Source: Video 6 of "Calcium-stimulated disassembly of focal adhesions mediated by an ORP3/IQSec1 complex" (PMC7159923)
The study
The authors work with cultured human breast cancer cells (MDA-MB-231) and ask how calcium entry, lipid transfer proteins and small GTPases affect focal adhesions and cell migration. One question is whether the lipid transfer protein ORP3 acts on PI4P, a lipid of the plasma membrane.

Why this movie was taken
It is the comparison condition, without added ORP3. Cells express GFP-P4M2X (green), a probe that binds PI4P, and mCherry not fused to any other protein (red). A companion movie uses mCherry-ORP3 instead. Thapsigargin, which blocks calcium uptake into the endoplasmic reticulum and so leads to calcium entry from outside, was added 2.5 min after the start (1 µM). Spinning disc confocal, a single focal plane containing the ventral (lower) plasma membrane, one frame every 15 s for 30 min. One panel with both colours merged; two cells are in view. No clock is printed. Scale bar 10 µm.

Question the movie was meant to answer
In cells with mCherry alone, what happens to the PI4P probe at the plasma membrane before and after thapsigargin?

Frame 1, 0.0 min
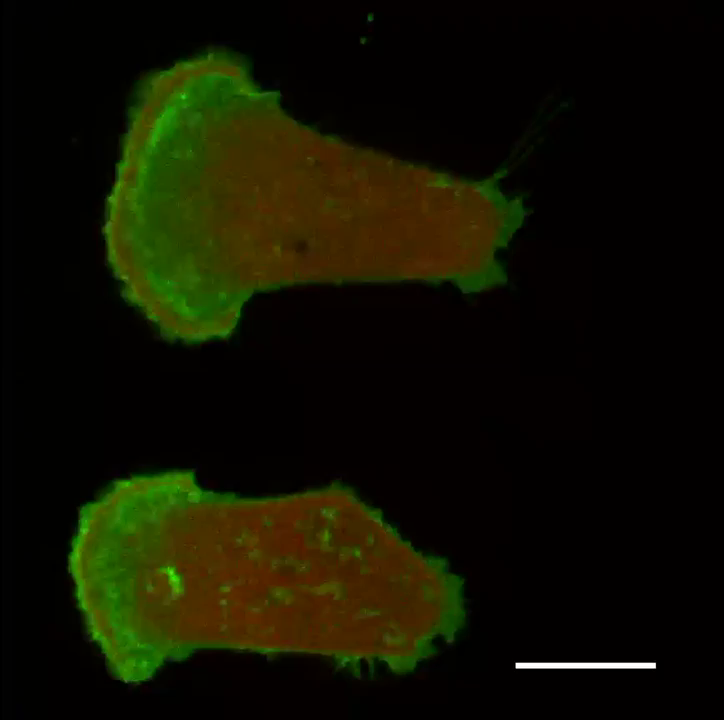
These breast cancer cells keep a pool of PI4P in the plasma membrane, made from phosphatidylinositol by lipid kinases and used partly as the precursor of PI(4,5)P2. GFP-P4M2X reports where PI4P is accessible, whereas free mCherry simply fills the cytosol. In other work, ORP-family proteins at ER-plasma membrane contacts move PI4P to the ER, where Sac1 degrades it. Thapsigargin will block the SERCA pump, so the ER store leaks empty and, through STIM1 and Orai channels, calcium enters from outside. Without added ORP3, this movie tests what that calcium rise does to PI4P by itself, although any endogenous ORP3 remains.

Before the drug, both cells look polarized for migration: each spreads a broad, fan-shaped lamella at one end and narrows to a ragged rear, where the upper cell trails thin processes, probably retraction fibres. P4M2X outlines the cell edges and dominates the lamella, consistent with a resting plasma membrane pool of PI4P. Part of that contrast is geometric, since a thin lamella holds little cytosol, while mCherry dominates the thicker body. A mCherry-richer band just behind the front probably marks a thicker zone. The lower cell also carries P4M2X on a bright curved structure and scattered patches, possibly endosomes, macropinosomes or Golgi membranes, which also hold PI4P.

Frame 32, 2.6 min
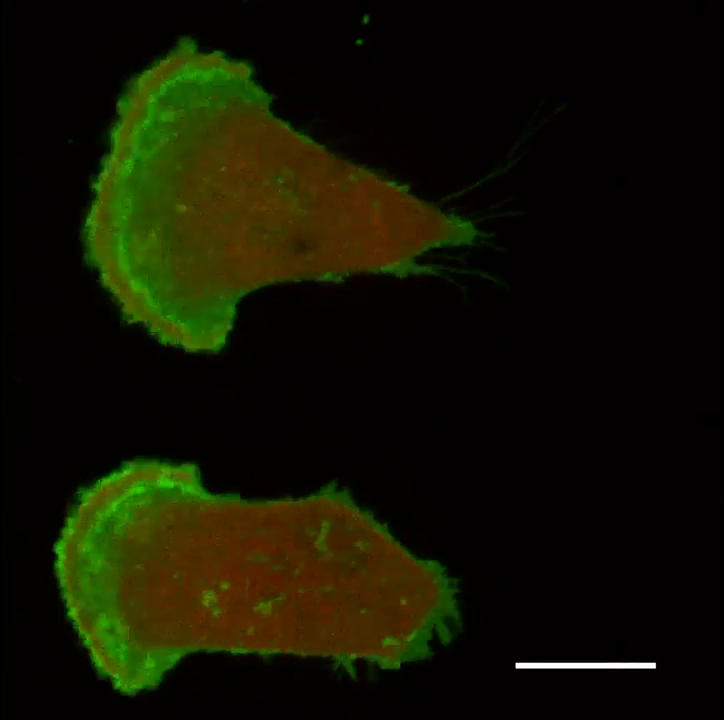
Both cells are still crawling on their baseline PI4P pool. The drug went in only seconds before this frame, so its absence of visible effect says nothing yet about the calcium response. The fronts advance by 0.5–1 µm, probably through actin polymerization. The mCherry-richer band and the P4M2X-rich line behind it move along with the edge, so they belong to the protruding front rather than to a fixed patch of membrane. In the upper cell this line already brightens by about a fifth before the drug, so the baseline is not flat.

The upper cell's rear retracts faster, by about 3 µm, mostly between 0.6 and 2.2 min, narrowing to a point. It leaves new P4M2X-labelled threads where it had been attached, which supports calling them retraction fibres. Adhesion release and myosin contraction probably drive this. The lower cell's rear hardly moves.

P4M2X stays on the edges and lamella throughout. In the lower cell, the bright curved structure compacts and then disappears from this plane while the patches rearrange, as expected of mobile endosomes or macropinosomes. The patches also blur at 2.6 min, but the whole field shifts and softens as the drug goes in, so that last change is probably one of focus.

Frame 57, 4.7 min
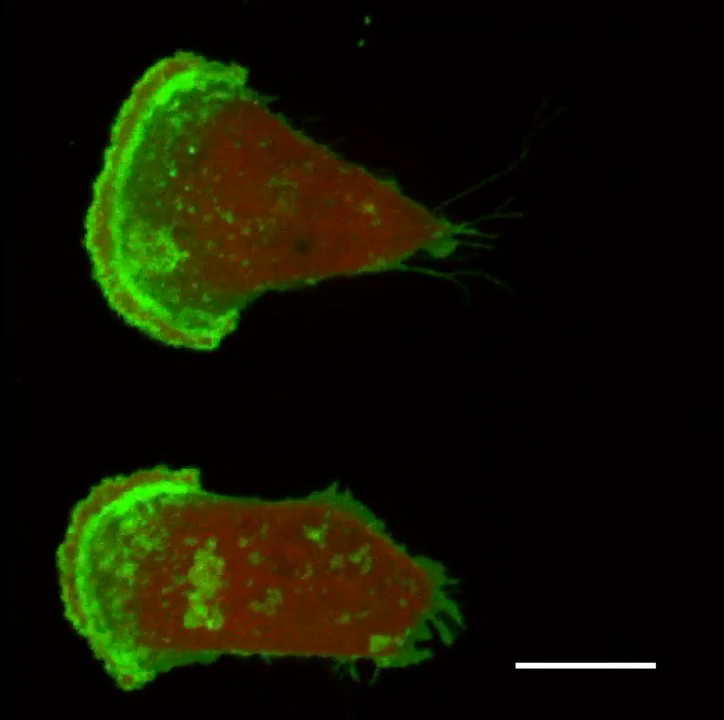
Instead of losing PI4P after thapsigargin, both cells recruit more P4M2X to their membranes. The first gain shows about a minute after the drug, in the lower cell's patches and the upper cell's front line by 3.7 min, then strengthens through 4.7 min, when the lines behind the fronts are about half again as bright as at the drug. The upper cell's lamella gains spots and a lacy patch. Meanwhile the diffuse P4M2X over the cell bodies falls, by about a quarter in the upper cell and less in the lower, as if unbound probe were moving from cytosol to membrane. Cytosolic mCherry there does not fall, so a shift of focus toward the glass cannot by itself explain the exchange.

Store depletion and calcium entry probably underlie this, perhaps through increased PI 4-kinase activity or PI(4,5)P2 dephosphorylation; strong phospholipase C consumption of PI4P would predict the opposite. The lower cell's patches enlarge largely in place, so some may be ventral membrane domains rather than the mobile vesicles I suggested.

The fronts creep forward another 0.3 µm until about 3.7 min, then stop, slip back slightly and become smoother. The upper cell's body draws in about 1 µm at the rear while its P4M2X-rich tip barely moves, so protrusion stalls as contraction of the body continues.

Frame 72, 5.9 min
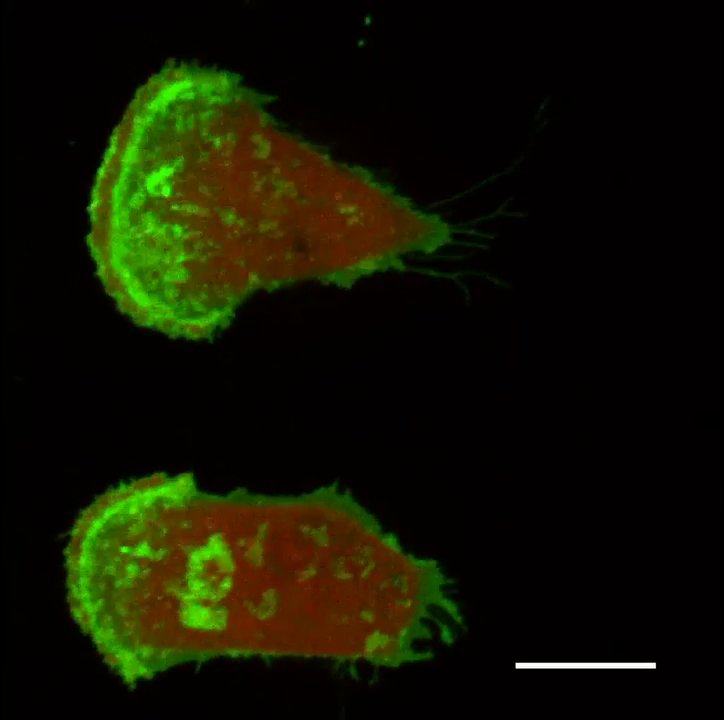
The P4M2X gain reaches a plateau about two and a half minutes after thapsigargin and then spreads rather than deepens. The line behind each front peaks near 5.0 min and begins to dim, while probe builds up elsewhere. In the upper cell, the bright dots fade by about 5.4 min, then broader P4M2X patches appear across the lamella and body, intensifying through 5.9 min. The lower cell's large cluster merges into a bright ring and block. These flat, irregular domains grow largely in place, favouring ventral membrane over moving vesicles. Local PI4P synthesis could enlarge them, but membrane settling closer to the glass or folding would also concentrate the probe.

Both cells are now contracting, losing about 3–6% of their spread area. The fronts have gone from stalled to retreating, by only 0.2–0.3 µm at mid-front and more at the upper cell's corners, while the P4M2X line behind them stays nearly still and the mCherry-richer band narrows. The edges become spiky again, and small P4M2X-rich fringes extend along the flanks, mainly after 5.5 min. The upper cell's rear keeps drawing in, by roughly 0.5–1 µm, so this cell shortens from both ends. Calcium-driven actomyosin contraction and altered Rho-family GTPase signalling probably contribute.

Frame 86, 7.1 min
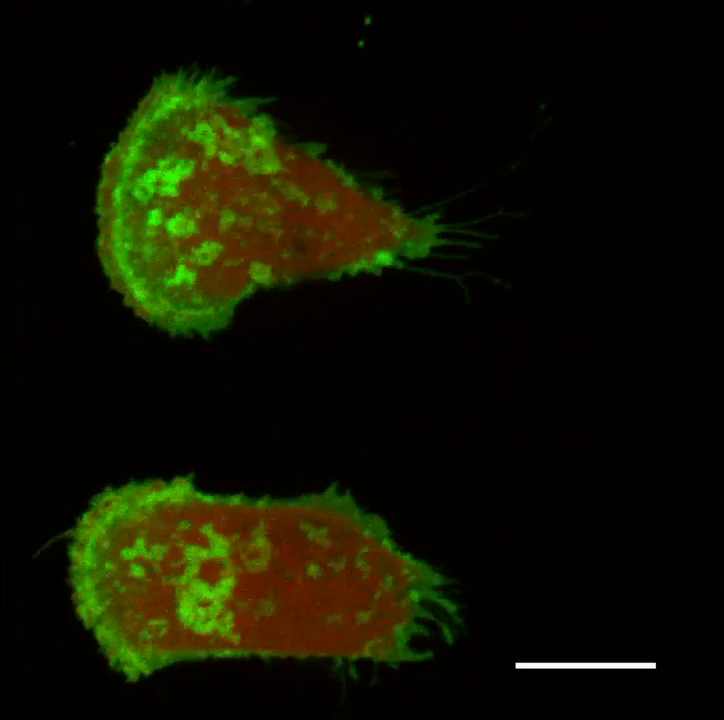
The PI4P response is now redistributing rather than rising. In the upper cell, P4M2X leaves the diffuse lamellar background and the dimming line behind the front, and gathers in discrete, sharp-edged domains. Much of this switch appears between 6.1 and 6.4 min, when the field also shifts slightly and both cells sharpen, so refocusing probably exaggerates its speed; a cluster near one flank then expands until 7.1 min, beyond that step. Over the same period, the lower cell's ring and block remodel into a lacy, two-ringed domain while some smaller patches fade. These domains are therefore dynamic, perhaps reflecting local lipid turnover or ventral membrane moving toward and away from the glass. P4M2X per area of cell stays nearly level, giving no sign of net PI4P loss, although the total in this plane slips back as the cells shrink.

Contraction is now at its fastest: the upper cell loses about a tenth of its spread area and the lower about a twentieth. The fronts retreat by about 0.7 and 0.5 µm respectively. The upper cell's rear also draws in slightly, so this cell is shortening from both ends. Its front corner leaves P4M2X-labelled spikes, probably retraction fibres held by remaining adhesions. A thin process appears ahead of the lower cell by 7.0 min, possibly a filopodium or retraction fibre.

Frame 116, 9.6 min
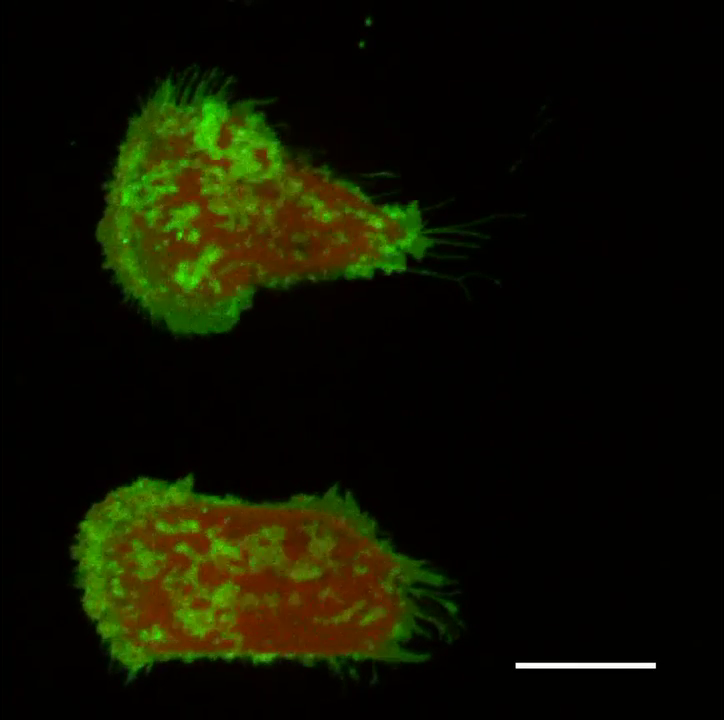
PI4P-rich membrane is spreading into a broader mosaic, and 5–7 minutes after thapsigargin, P4M2X still gives no sign of net PI4P loss. In the upper cell, the flank cluster brightens and joins neighbouring patches into a lacy network, while the continuous line behind the front breaks up, especially after 8.8 min. The lower cell's two-ringed domain also disperses, as broader, fainter patches form farther back. Local PI4P turnover could remodel these domains. The gaps hold only some 10–15% more mCherry yet less than half the P4M2X, so displacement of the membrane from the focal plane is probably not the whole explanation; folded membrane remains possible.

The upper cell's polarity is weakening. Its upper front corner withdraws, lengthening probable retraction fibres, while the opposite corner extends a smooth, mCherry-poor sheet by about 1 µm. From 8.4 min, its rear grows a ruffled, P4M2X-rich fringe, even as the tip pulls in about 1 µm. This suggests that protrusive activity, perhaps Rac-driven, is no longer confined to the front. Shrinkage slows to a halt near 9 min, leaving the upper cell with about a fifth less spread area than at the drug. The lower cell keeps its elongated shape but retreats about half a micrometre at the front, more than the upper cell's mid-front; its thin process is gone by 8.0 min.

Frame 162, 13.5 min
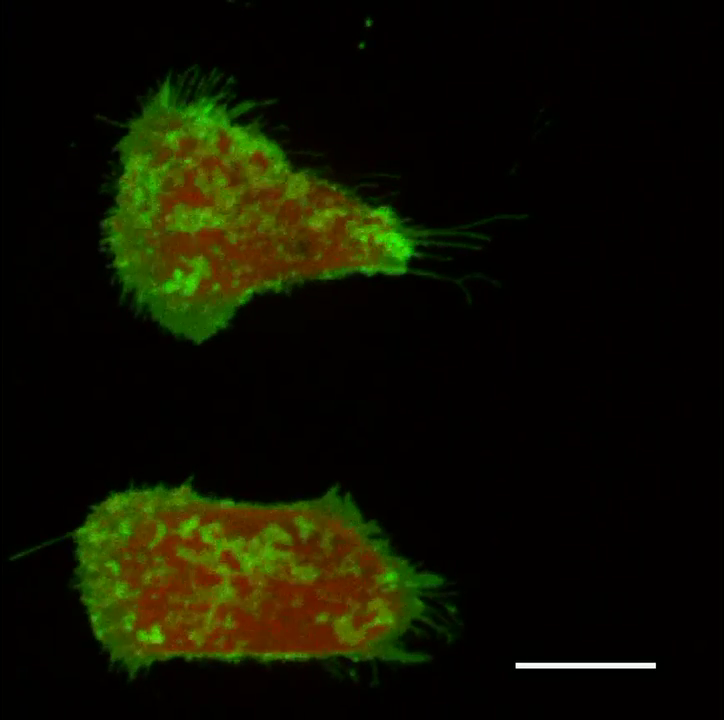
Around eleven minutes after thapsigargin, both cells still hold accessible PI4P at the ventral membrane, so calcium entry without added ORP3 has not visibly depleted it. P4M2X instead keeps relocating: the upper cell's flank cluster fades into a finer mosaic, mostly by 11.6 min, while probe gathers at its rear into a bright ring-like domain by 12.2–12.8 min. The lower cell also gains a curved domain near its rear by 12.8 min. Such opposite changes within one cell argue against a uniform focus shift, though local folding or settling of membrane could still contribute.

The upper cell's rear protrusion is short-lived: a small sheet pushes out around 10.9 min, then withdraws, leaving the tip about 1 µm shorter and smoother. Its front becomes spiky as it retreats, while the lower corner sheet folds near 10.3 min and later tapers outward.

By 10.9 min, the lower cell has a thin process about 5 µm long ahead of its front. It reaches beyond ground the cell covered during the movie, favouring a filopodium over a retraction fibre, perhaps one that swung into focus.

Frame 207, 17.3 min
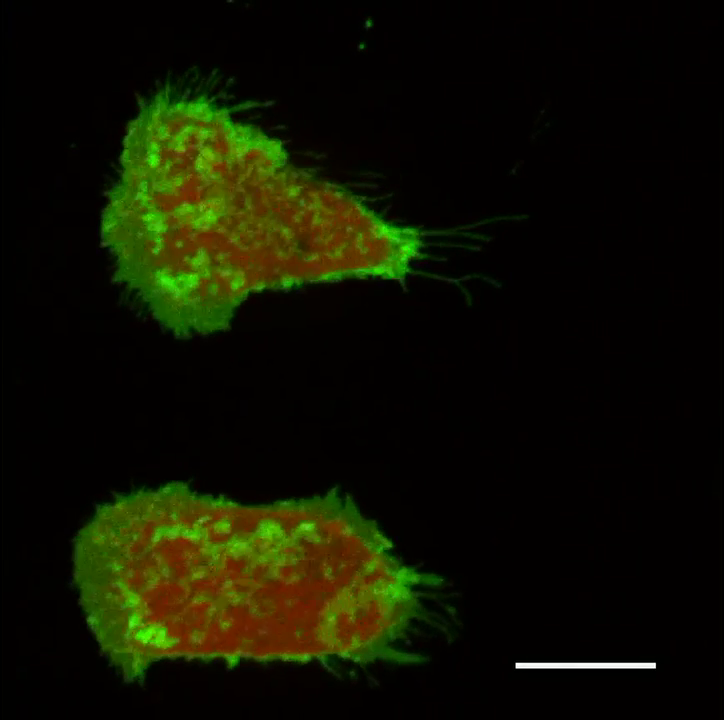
Nearly fifteen minutes after thapsigargin, both cells still keep accessible PI4P at the ventral membrane, so without added ORP3 the early P4M2X gain has given way to relocation rather than obvious loss. In the upper cell, the rear ring-like domain breaks up and shrinks to the tip by 15.4 min, while bright patches gather in a row behind the front. The lower cell's rear domain instead spreads into a broader, fainter ring, and a cluster brightens near its front corner. Local lipid turnover or membrane settling remains possible for each.

The fronts have largely stopped retreating. From about 15–16 min, both broaden a smoother, mCherry-poor margin with little net advance, suggesting that lamellae are thinning and perhaps rebuilding through renewed Rac-driven actin assembly. The upper cell's tapered corner also becomes a blunt sheet.

The lower cell's thin process is gone by 14.4 min. Processes near the same site then come into view for single frames at 15.7, 15.9 and 16.7 min, each at a different angle, as expected of a mobile filopodium sweeping through the focal plane.

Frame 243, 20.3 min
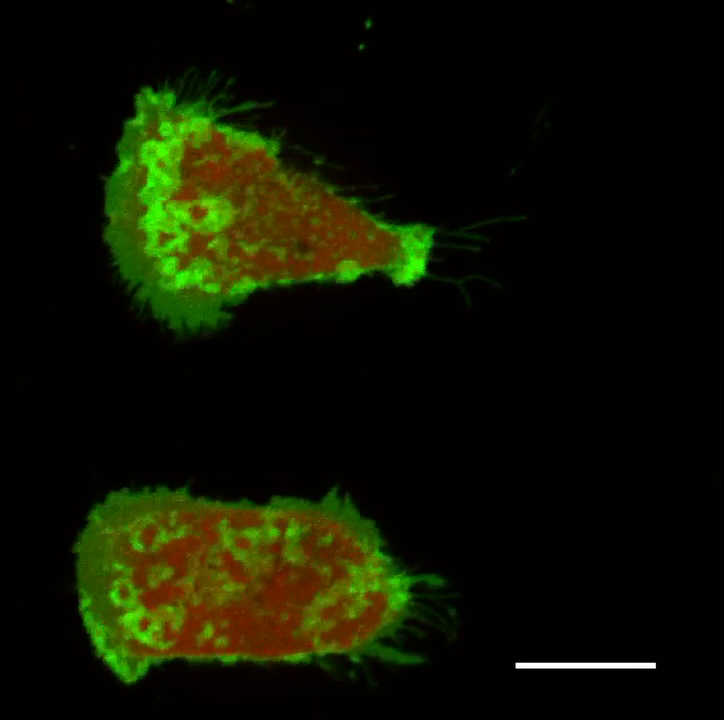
Nearly eighteen minutes after thapsigargin, the upper cell is concentrating accessible PI4P at both ends, so calcium entry without added ORP3 still brings no visible depletion. The row of patches behind its front fuses into a broad P4M2X-rich band, mostly from 18.3 to 19.8 min, while a neighbouring patch becomes a ring. The lower cell changes differently: its rear ring breaks up after 18.8 min, and small rings form nearer its front. Many rings enclose mCherry, which a fluid-filled macropinosome should exclude, favouring patterned or folded ventral membrane over vesicles. Local PI4P synthesis or membrane gathering could each build the bright band.

From 17.8 min, the upper cell's rear tip flares into a P4M2X-rich pad and pushes out about 1 µm over its retraction fibres, renewing the misplaced protrusion seen earlier, probably actin-driven. The front makes no net advance, and its lower corner sheet frays and shrinks, so the rebuilding I suggested there has not held. The lower cell's front corner edge brightens from 19.8 min, perhaps by ruffling.

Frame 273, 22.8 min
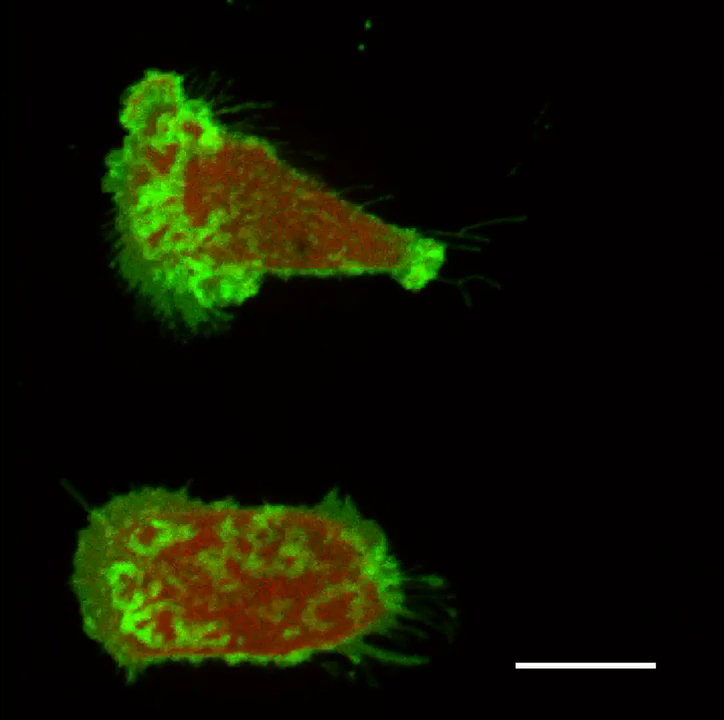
Some twenty minutes after thapsigargin, the upper cell still concentrates accessible PI4P toward its ends, and those P4M2X-rich regions are now pushing outward. From about 21.1 min, its upper front corner grows a rounded lobe that extends roughly 1 µm and takes in mCherry, while a second mass bulges over the frayed lower corner sheet. The rear pad also advances nearly 1 µm. Cytosol entering the lobes suggests thick protrusions: actin-driven ruffles are likely, although contraction-driven, bleb-like bulging is possible. Their growth over a minute or more is slow for typical blebs.

Between these lobes, the thin front margin narrows and retreats, so protrusion remains local rather than directional. The ring behind the front opens and fades by 21.5 min, and the body loses its coarser patches, consistent with PI4P-bearing membrane being remodelled rather than depleted overall.

The lower cell's bright corner edge dims by 22.4 min, so that probable ruffle was brief. Its small rings open into curved patches, and a thin process appears at the other front corner at 22.8 min, possibly a filopodium.

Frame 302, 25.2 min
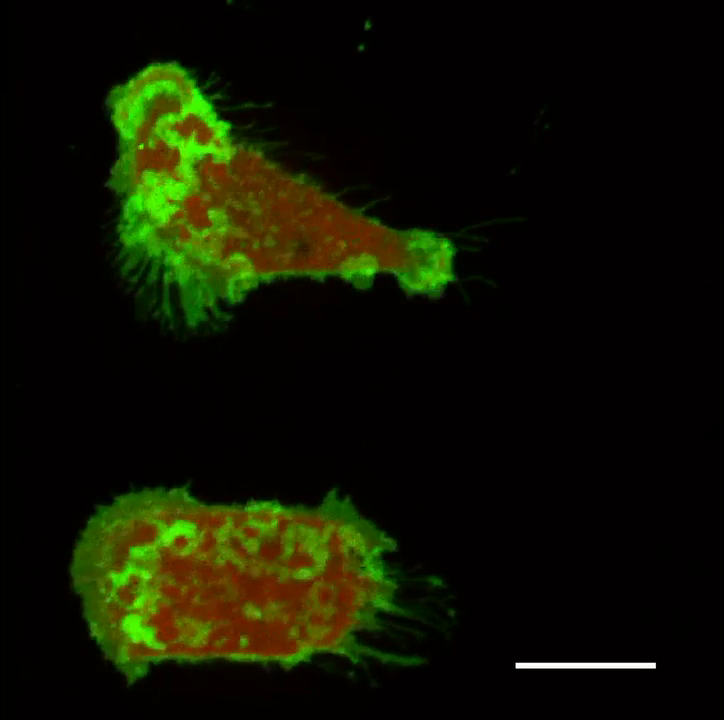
Nearly 23 minutes after thapsigargin, both cells still hold accessible PI4P. In the upper cell it stays concentrated at the ends while the shape is remodelled unevenly. The upper front lobe widens and pushes out another 0.5–1 µm, and the rear pad broadens and advances by about a micrometre. The opposite front corner withdraws: its P4M2X-rich mass shrinks after 24.0 min to a small ring, and the frayed sheet resolves into separate fibres, probably held by remaining adhesions.

On the flank near the rear, a rounded, P4M2X-rich bulge pulses twice at one site. It swells out about 1 µm by 23.2 min, shrinks by 23.7 min, then swells again to 2–3 µm across by 24.6–24.8 min. Its dome shape and repeated swelling, each within a minute or so, suggest contraction-driven blebbing, although a small ruffle could also pulse this way.

The lower cell's thin process has gone by 23.2 min. Its front stays put, but from 24.8 min its rear draws in slightly between fibres, as local contraction would predict. P4M2X gathers into a bright block near one front corner while other domains rearrange, again favouring relocation over net loss.

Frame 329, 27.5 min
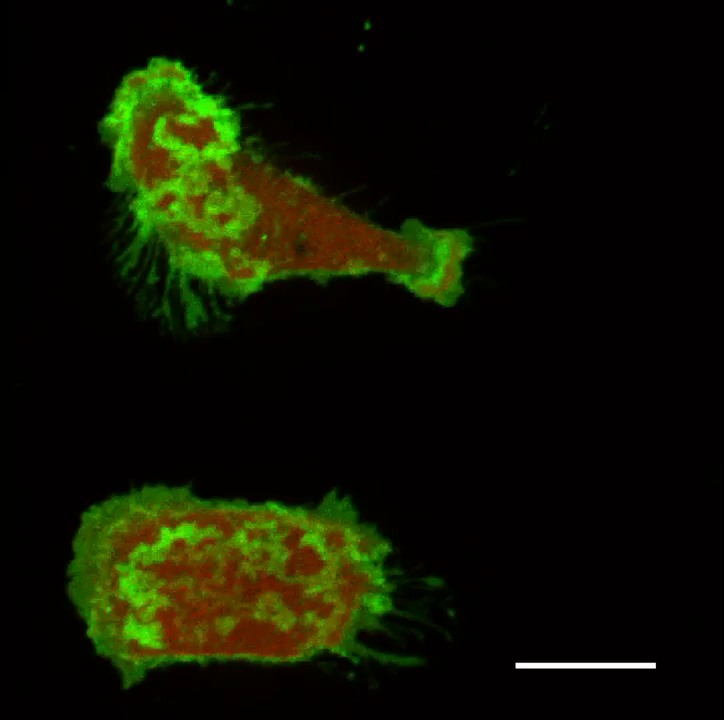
Twenty-five minutes after thapsigargin, both cells still hold accessible PI4P in the ventral membrane, and the upper cell is now extending most clearly at its former rear. The rear pad flares into a broad fan and advances about 1 µm, with mCherry entering its rim by 27.5 min, so cytosol probably follows actin-driven protrusion. The front lobe gains only about half a micrometre. Meanwhile the lower front corner keeps withdrawing, leaving longer P4M2X-labelled fibres, probably still held by adhesions.

The flank bulge has sunk back to the cell edge by 26.0 min and is nearly gone by 27.5 min. Its second swelling thus takes over a minute to subside, slow for a bleb but not long enough to exclude one, so bleb and small ruffle both remain possible.

P4M2X leaves the bright cluster behind the upper cell's front as rings form farther into the body, mostly after 26.3 min. The lower cell hardly moves, but its domains break into a finer mosaic and a curved row behind the front. The two cells change in different ways, and neither loses sharpness overall, so remodelling of the membrane fits better than a common focus shift.

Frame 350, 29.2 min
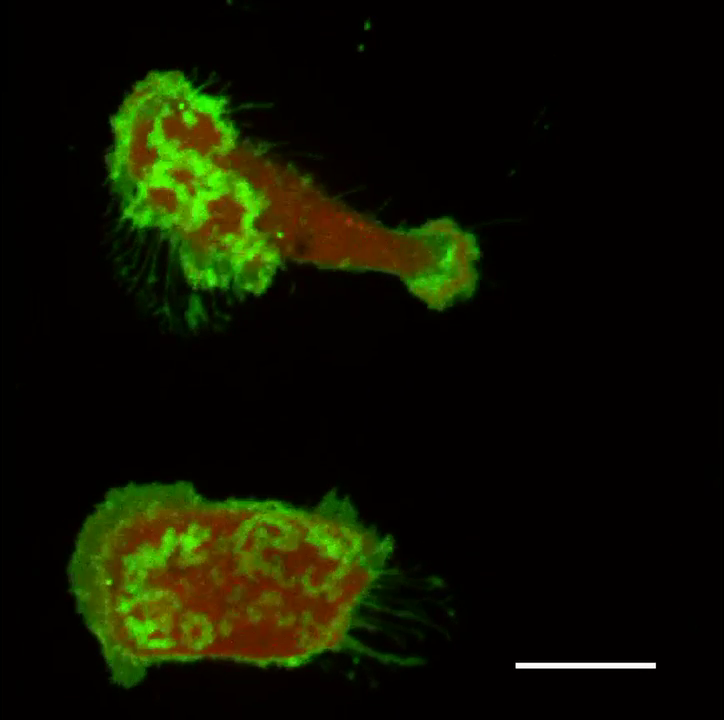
Nearly 27 minutes after thapsigargin, both cells still hold accessible PI4P at the ventral membrane: without added ORP3, calcium entry has rearranged this pool without visibly depleting it. In the upper cell, P4M2X collects into sharp, connected walls around enlarging mCherry-rich gaps, most abruptly between 28.7 and 29.0 min. The gaps keep slightly more mCherry than the walls, so the cell has not simply lifted off the glass there, which would remove both signals from this plane. Local lipid turnover, or membrane folded and gathered into the walls, could produce this pattern.

The upper cell's front lobe now withdraws by roughly 1 µm, while a P4M2X-rich lobe bulges about 1 µm from the lower front corner, alongside its fibres. The nearby flank draws in, as contraction would predict, and the rear pad rounds and gains about half a micrometre. Protrusion thus remains scattered rather than directional.

The lower cell is no longer nearly still. Part of its rear pulls in by about 2 µm, mostly from 27.8 to 28.6 min, turning the edge oblique and exposing longer fibres probably held by adhesions. Its front spreads a smoother, mCherry-poor margin with little net advance, suggesting local lamella rebuilding.

